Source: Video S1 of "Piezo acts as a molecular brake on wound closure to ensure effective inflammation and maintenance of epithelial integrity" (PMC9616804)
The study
The authors use a laser to wound the ventral epidermis of living stage 15 Drosophila embryos, follow repair by confocal imaging, and test what Piezo, a mechanosensitive channel involved in calcium influx, does in the response to damage.

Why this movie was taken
It compares wounds in two genotypes, side by side. Left panel: control embryo. Right panel: Piezo-/- (Piezo knockout) embryo. Both are seen from the ventral side. Green is Neuroglian (Nrg), a septate junction component tagged by a GFP protein trap, which marks the epidermis and outlines its cells. The magenta asterisk marks the wound site. Z-stacks 11 µm deep were taken every 30 s. The printed clock (h:min:s) runs from -00:00:30, before wounding, to 01:29:00 after wounding. Scale bars 20 µm.

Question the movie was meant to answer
How do the wound and the surrounding epidermal cells change over about 90 min after laser wounding, and is there any difference between control and Piezo-/- embryos?

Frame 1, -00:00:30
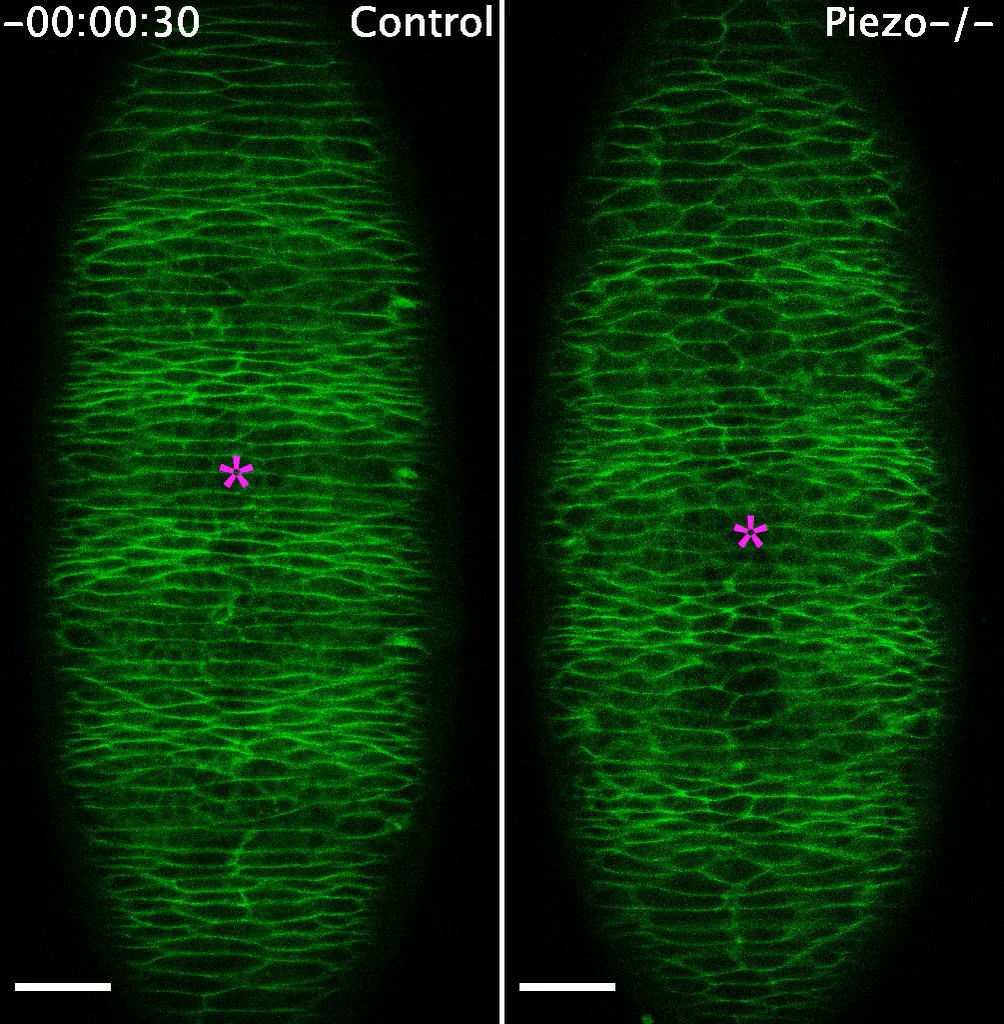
The ventral epidermis of a stage 15 Drosophila embryo is a single-layered epithelium that seals the body before the larval cuticle is complete. Its cells are joined by adherens junctions, which carry tension, and by more basal septate junctions, which block leakage between cells. Nrg-GFP outlines the cells in both embryos, so the septate-junction protein is at cell borders even without Piezo.

Both sheets are still intact: continuous borders run through each marked site, close to the ventral midline. Most cells are stretched around the body's circumference, and repeating bands of narrow, closely packed cells alternate with broader ones, reflecting segmental patterning, probably including the future denticle belts. Midline cells look rounder and more polygonal in this mutant, but with one embryo per genotype, slight differences in age or focal plane could explain that.

In other studies of this epidermis, wounding triggers a rapid calcium rise, then an actomyosin cable and protrusions at the wound edge draw the hole closed while neighbours stretch and rearrange. Piezo opens under membrane tension and admits calcium, so it could link damage or stretch to these responses. The experiment asks whether losing it changes closure or how neighbouring cells keep their shape and contacts.

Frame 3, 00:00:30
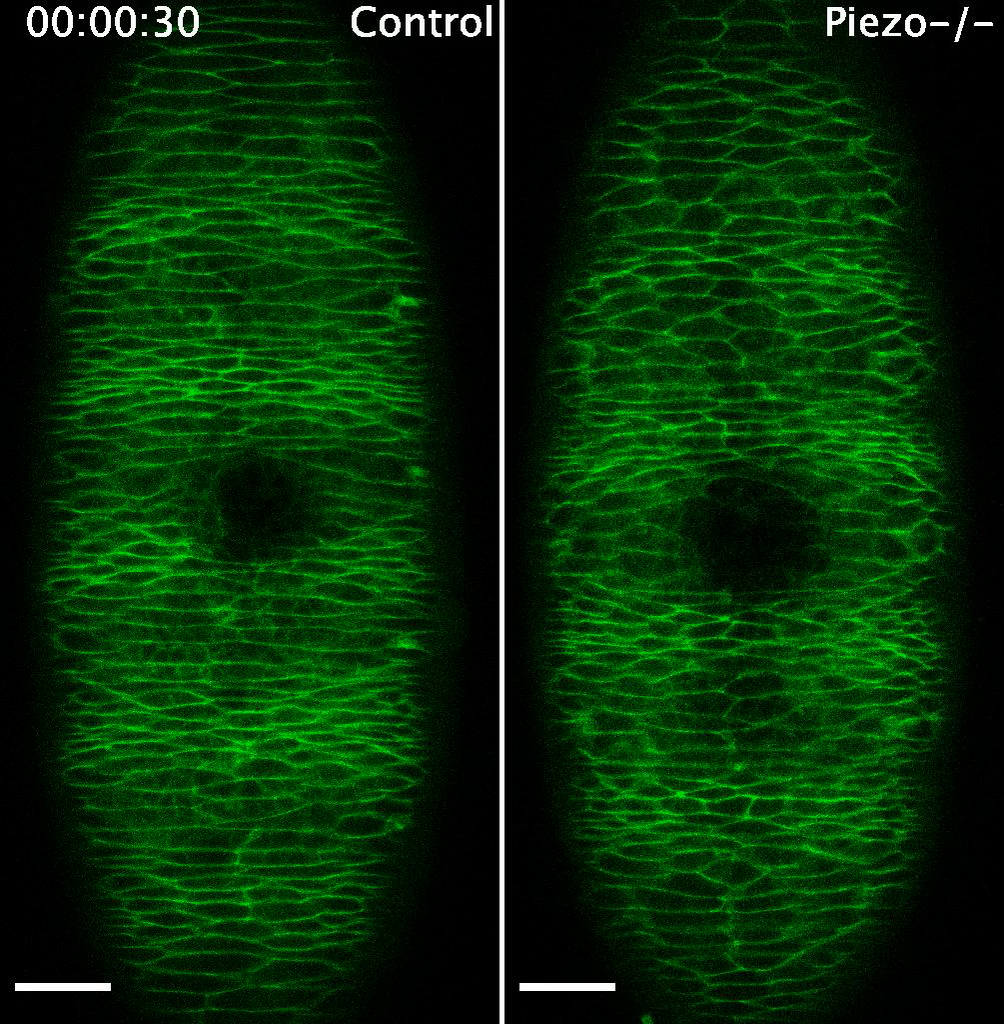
The laser has broken the epithelium's mechanical continuity, and the surviving cells are recoiling from the damage in both embryos. At time zero Nrg-GFP was merely dimmed in a patch, with faint borders still crossing it, which bleaching alone could explain. Thirty seconds later those borders are gone and neighbouring borders bow around a rounded gap, so the sheet has really opened. Cells on the lateral flanks look shorter and plumper, especially in the mutant, as expected if circumferential tension was released when their partners were lost.

This is too early for closure; the opening probably reflects stored tension and tissue elasticity rather than new contractility. Nothing here reports calcium, but in this study's companion calcium movie a flash surrounds the wound within 5–10 s in both genotypes and is already fading by 30 s, so the signal has probably crested here too.

The gap is about 20 µm across in control and nearly 30 µm in the mutant. Laser damage or pre-existing tension could account for that in single embryos, so repair should be judged relative to each starting size. Clearly, the mutant sheet can still recoil without Piezo.

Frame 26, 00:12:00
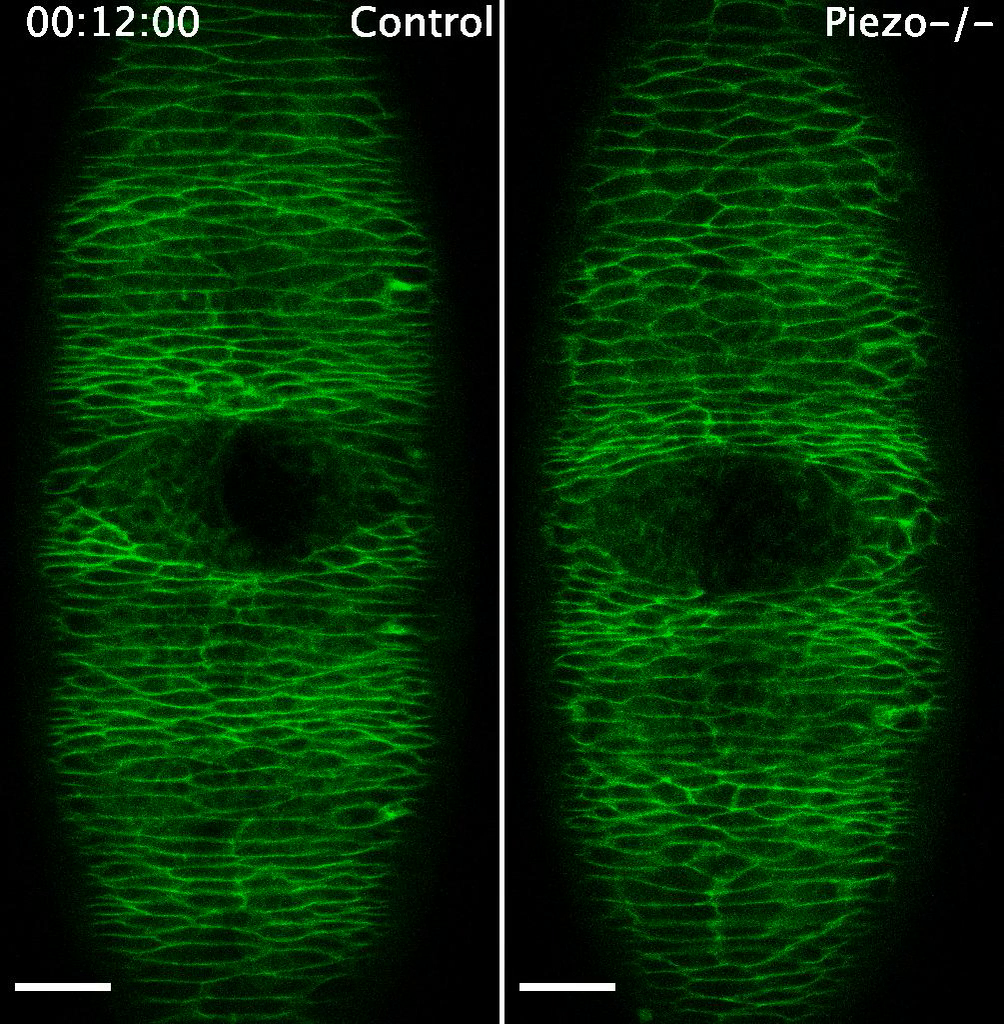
Both epidermal sheets have finished recoiling, and their rims have already begun to turn inward along the body axis. Opening peaks at about 3–5 min, when each gap is roughly 60 µm around the circumference and 33–35 µm along the axis. By 12 min the axial width has fallen to about 30 µm in control and 29 µm in the mutant, mostly because the posterior margin and the cells behind it move toward the hole, while the lateral corners stay out. Each wound has become a lens, as expected if tension is highest around the circumference. Severed lateral cells have shortened and rounded up, while cells anterior and posterior to the hole stay elongated and pack closely against its rim.

The fine mesh of small, rounded outlines inside the rim is probably the underlying nerve cord, whose neurons and glia also carry Nrg. The darkest core is therefore not the whole wound, and the 30-second size difference I noted is a poor baseline: the fully opened wounds are similar in both genotypes.

In other wounds of this epidermis, actin gathers at the rim by about 5 min and forms a cable by about 15 min (PMC4876545), which fits the early turn, although Nrg-GFP cannot show it and elastic settling could contribute. So far, losing Piezo has not visibly altered opening.

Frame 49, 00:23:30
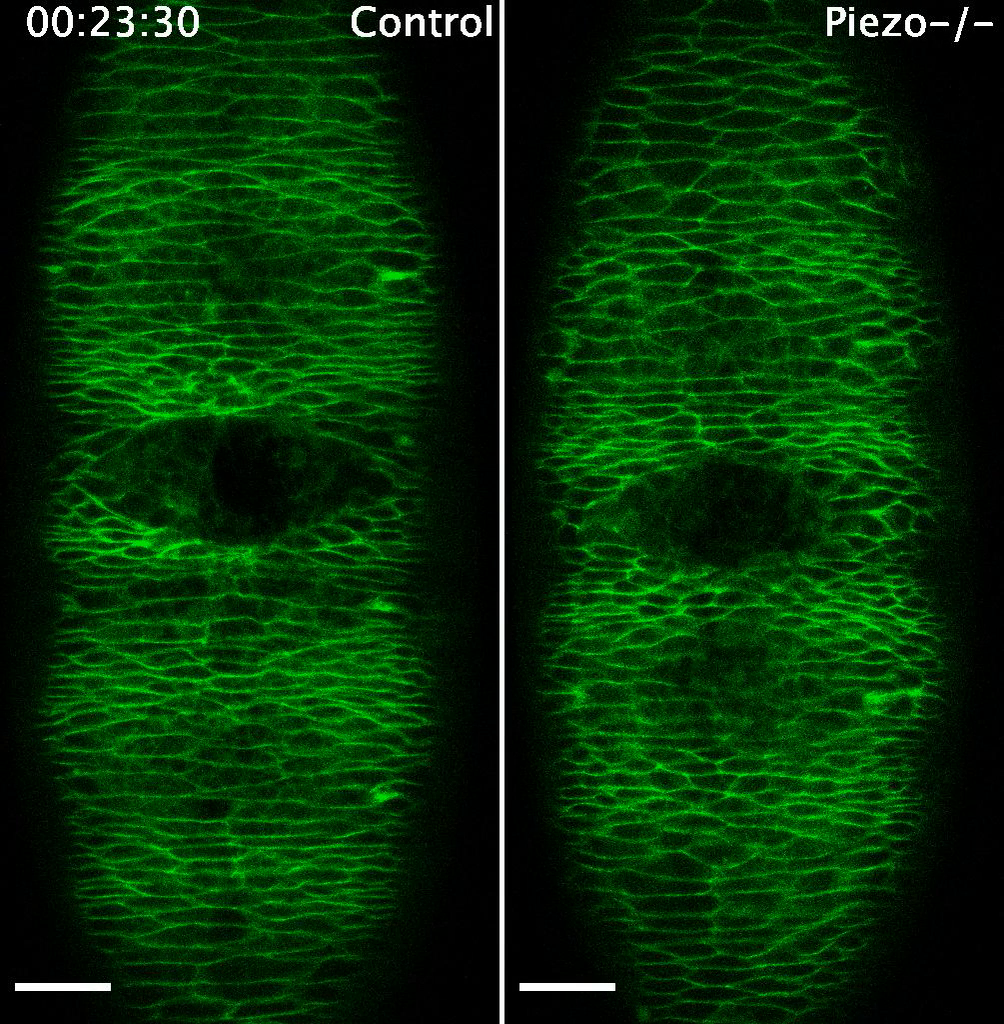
The two sheets are now diverging: the Piezo-/- epidermis brings in its whole rim, while the control narrows only along the body axis. The mutant opening shrinks steadily from about 57 by 29 µm to 45 by 22 µm, losing about 40% of its area. Its lateral corners start moving inward during this interval, and flank cells advance together with Nrg-marked borders still joining them. The control's axial width falls from about 30 to 26 µm, but its lateral corners barely move and the opening remains more than 60 µm long.

An all-round inward movement with a fairly smooth rim would fit a contracting actomyosin cable, probably helped by neighbours pushing or crawling in, though neither actin nor myosin is labelled. The control's corners look held out, perhaps by circumferential tension or a later build-up of contractility. A companion recording of these same embryos with a second label shows migratory cells, probably blood cells, entering both holes; by now they lie across about 60% of the control opening but roughly 45% of the smaller mutant one, so some haze inside the rim need not be epidermis.

Since the fully opened wounds were similar, starting size does not easily explain the lead. Piezo is therefore not needed for closure here and may even restrain it, but lower tissue tension or a slight age difference in this one mutant could also speed it.

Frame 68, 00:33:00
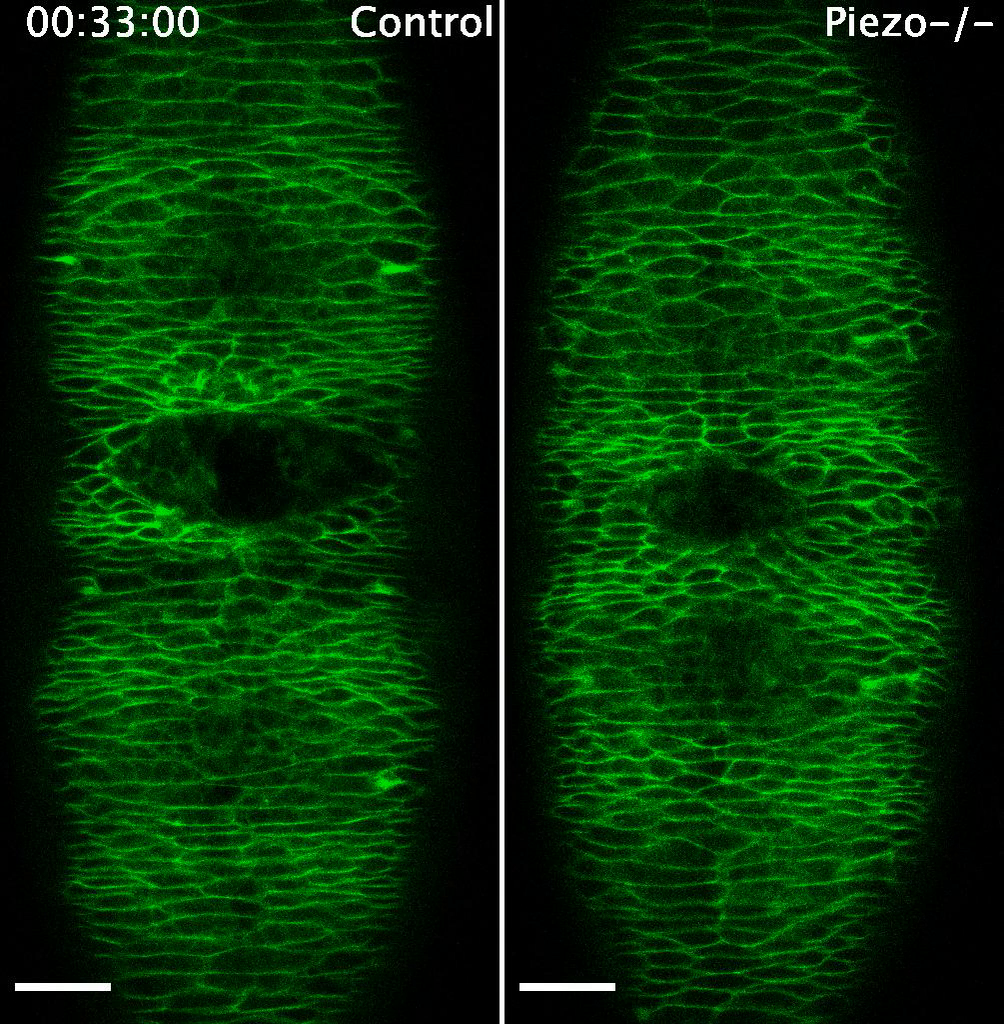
The control epidermis has now begun to bring in one of its lateral corners, while the Piezo-/- sheet carries on at about its earlier pace. The mutant opening halves in area, from about 45 by 22 µm to 32 by 16 µm. The control loses only about a sixth: one corner advances about 7 µm and the posterior margin keeps approaching, but the opposite corner stays where it was. Both rims had already been narrowing along the body axis, so the mutant's lead comes from an earlier advance of the flanks and a faster approach of the anterior and posterior margins.

In the mutant, flank cells follow the rim inward with their Nrg borders still joined, and some borders just posterior to the wound now slant toward it. Deformation is thus spreading beyond the first row, probably as rim contraction pulls on attached neighbours. In the control, the advancing corner is lined by short cells with sharp borders, so rim cells there remain connected too.

The late movement of the control flanks fits Piezo restraining repair, perhaps through calcium-dependent tension or adhesion, but embryo-to-embryo variation remains possible.

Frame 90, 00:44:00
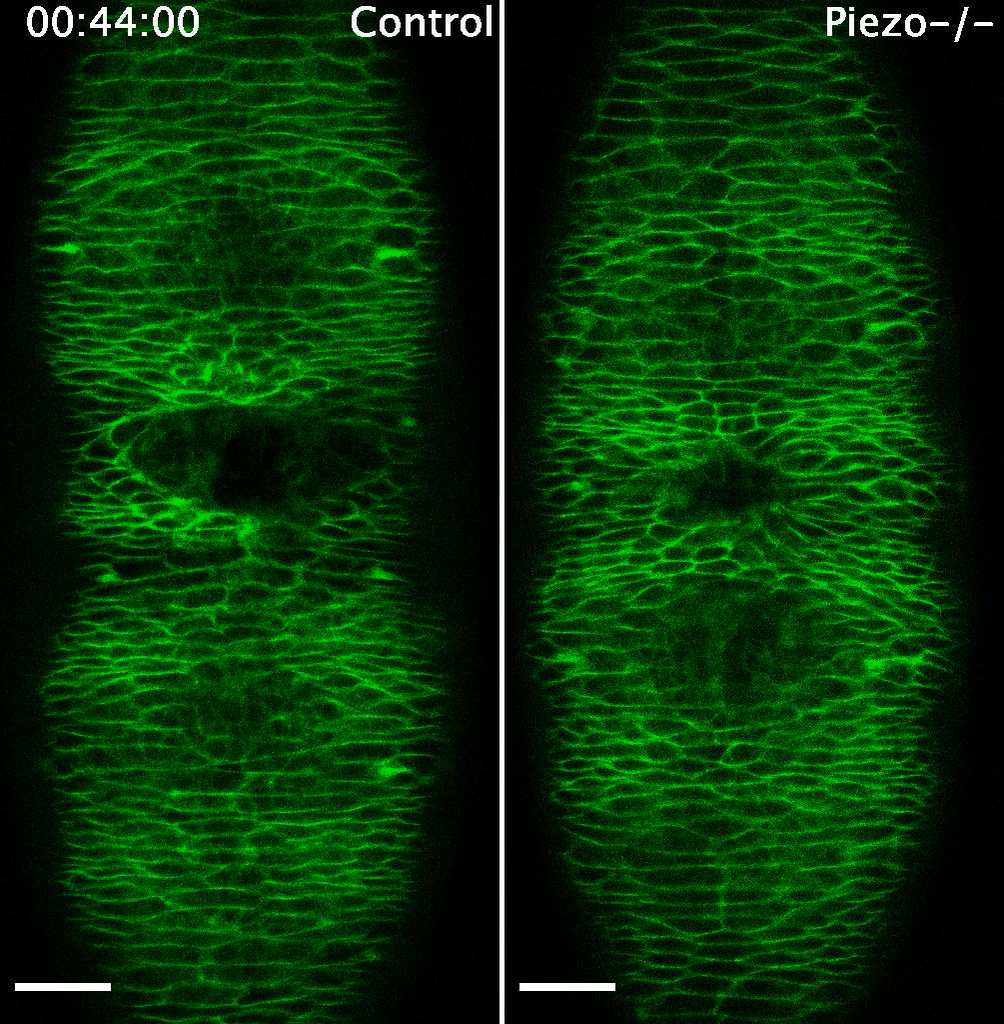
The Piezo-/- epidermis is now gathering its flanks into the wound, while the control goes through its slowest stretch. The mutant opening again loses about half its area, from roughly 32 by 16 µm to 20 by 13 µm, and most of that comes from the lateral corners. Flank cells advance with Nrg borders still joined, and many now taper and fan toward the hole, especially posterolaterally. A shrinking rim probably narrows their wound-facing ends while attached neighbours are pulled in behind. A hazy strip inside some of the sharp borders overlaps a probable blood cell labelled in the companion recording, so it need not be epidermis and the dark area may understate the true gap.

The control opening is still about 55 by 23 µm, only about 10% smaller than at 33 min, and neither flank advances more than 1–2 µm. Its anterior and posterior margins are crowded with strong Nrg signal, from compressed cells or from blood cells lying beneath them. The mutant's advantage is now mainly in its flanks, although this is still one embryo per genotype.

The oval midline patch in the segment behind the mutant wound, where sharp borders fade into a fine mesh, is probably not a second injury: a similar patch appears in front of the control wound. The sheet there may curve out of the imaged depth over the nerve cord.

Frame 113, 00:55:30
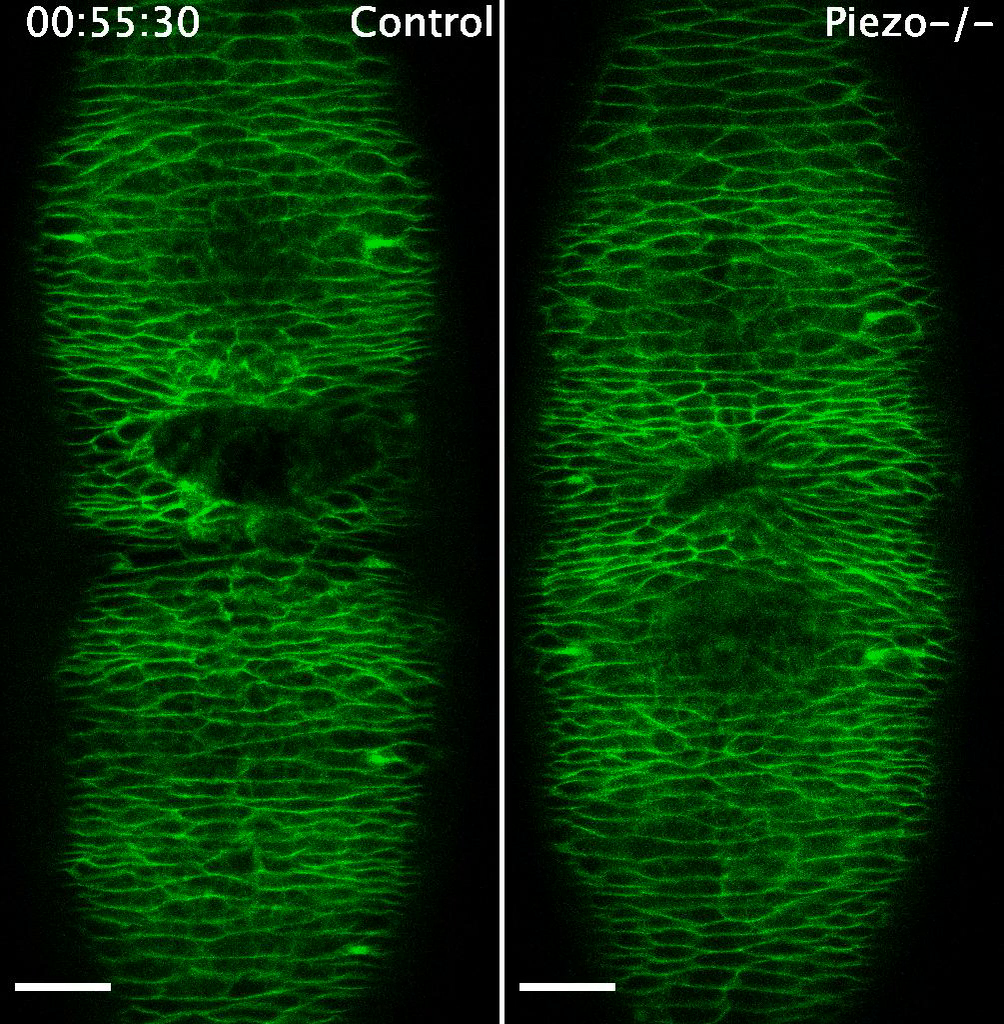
The Piezo-/- epidermis is drawing the anterior and posterior margins of its wound together, while the control is still bringing in its flanks. The mutant's opening has narrowed from a rounded hole to an oblique slit, about 22 by 7 µm, losing roughly half its area again with little change in length. Closure has thus switched from inward movement of the corners to apposition of opposing margins, which in other epithelia ends in filopodial zippering, not resolved here. Tapered flank cells still converge on the slit with Nrg borders joined, so the neighbours stay deformed and connected as the hole shrinks.

In the control, one lateral corner advances about 6 µm, lined by short, strongly outlined cells, and the opening is now near 48 by 20 µm. The opposite flank is too faint to judge. Posterior to this wound, a transverse cleft persists with dark gaps at its sides, probably a segmental groove dipping out of focus, perhaps deepened by pull from the wound.

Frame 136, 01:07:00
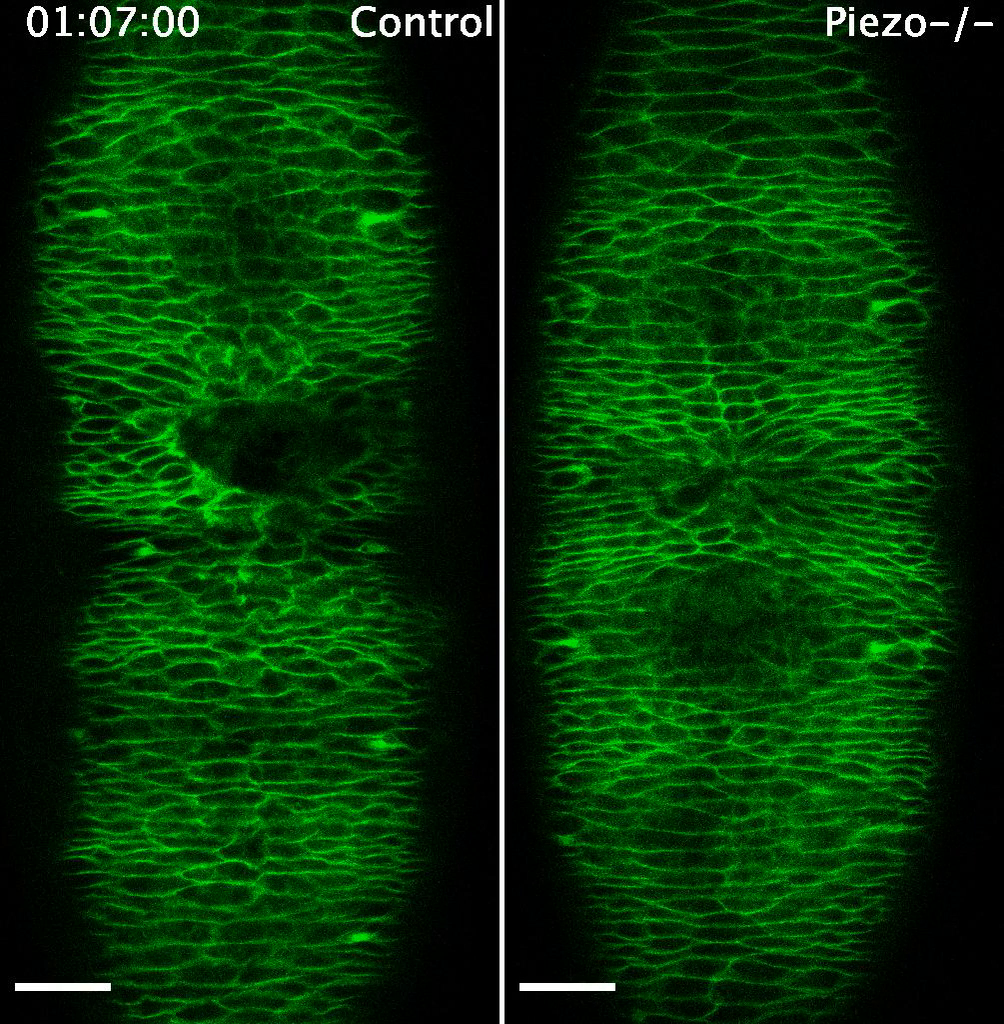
The Piezo-/- epidermis has almost sealed its wound, while the control is still drawing in its flanks. The mutant's slit narrows to a seam and its margins meet along most of their length by about 63 min, leaving a small, dim, wedge-shaped patch beside it. The patch could be a last gap or a tapered cell partly out of focus. Nrg-marked borders now radiate from this point like a rosette, and midline borders just anterior line up toward it. Neighbours thus remain stretched and tapered, so cell shape has yet to relax even though the edges have nearly met. Whether new septate junctions join them is not resolved.

The control opening shrinks by about a quarter, to roughly 40 by 19 µm. One flank advances about 6 µm behind a strong Nrg rim, and the opposite flank, now clearer, edges inward by about 2 µm. At a similar size, about 40 min earlier, the mutant wound was shrinking faster, so a delayed start alone does not explain the control's lag. Piezo may restrain the closing process itself, though one embryo per genotype cannot establish that.

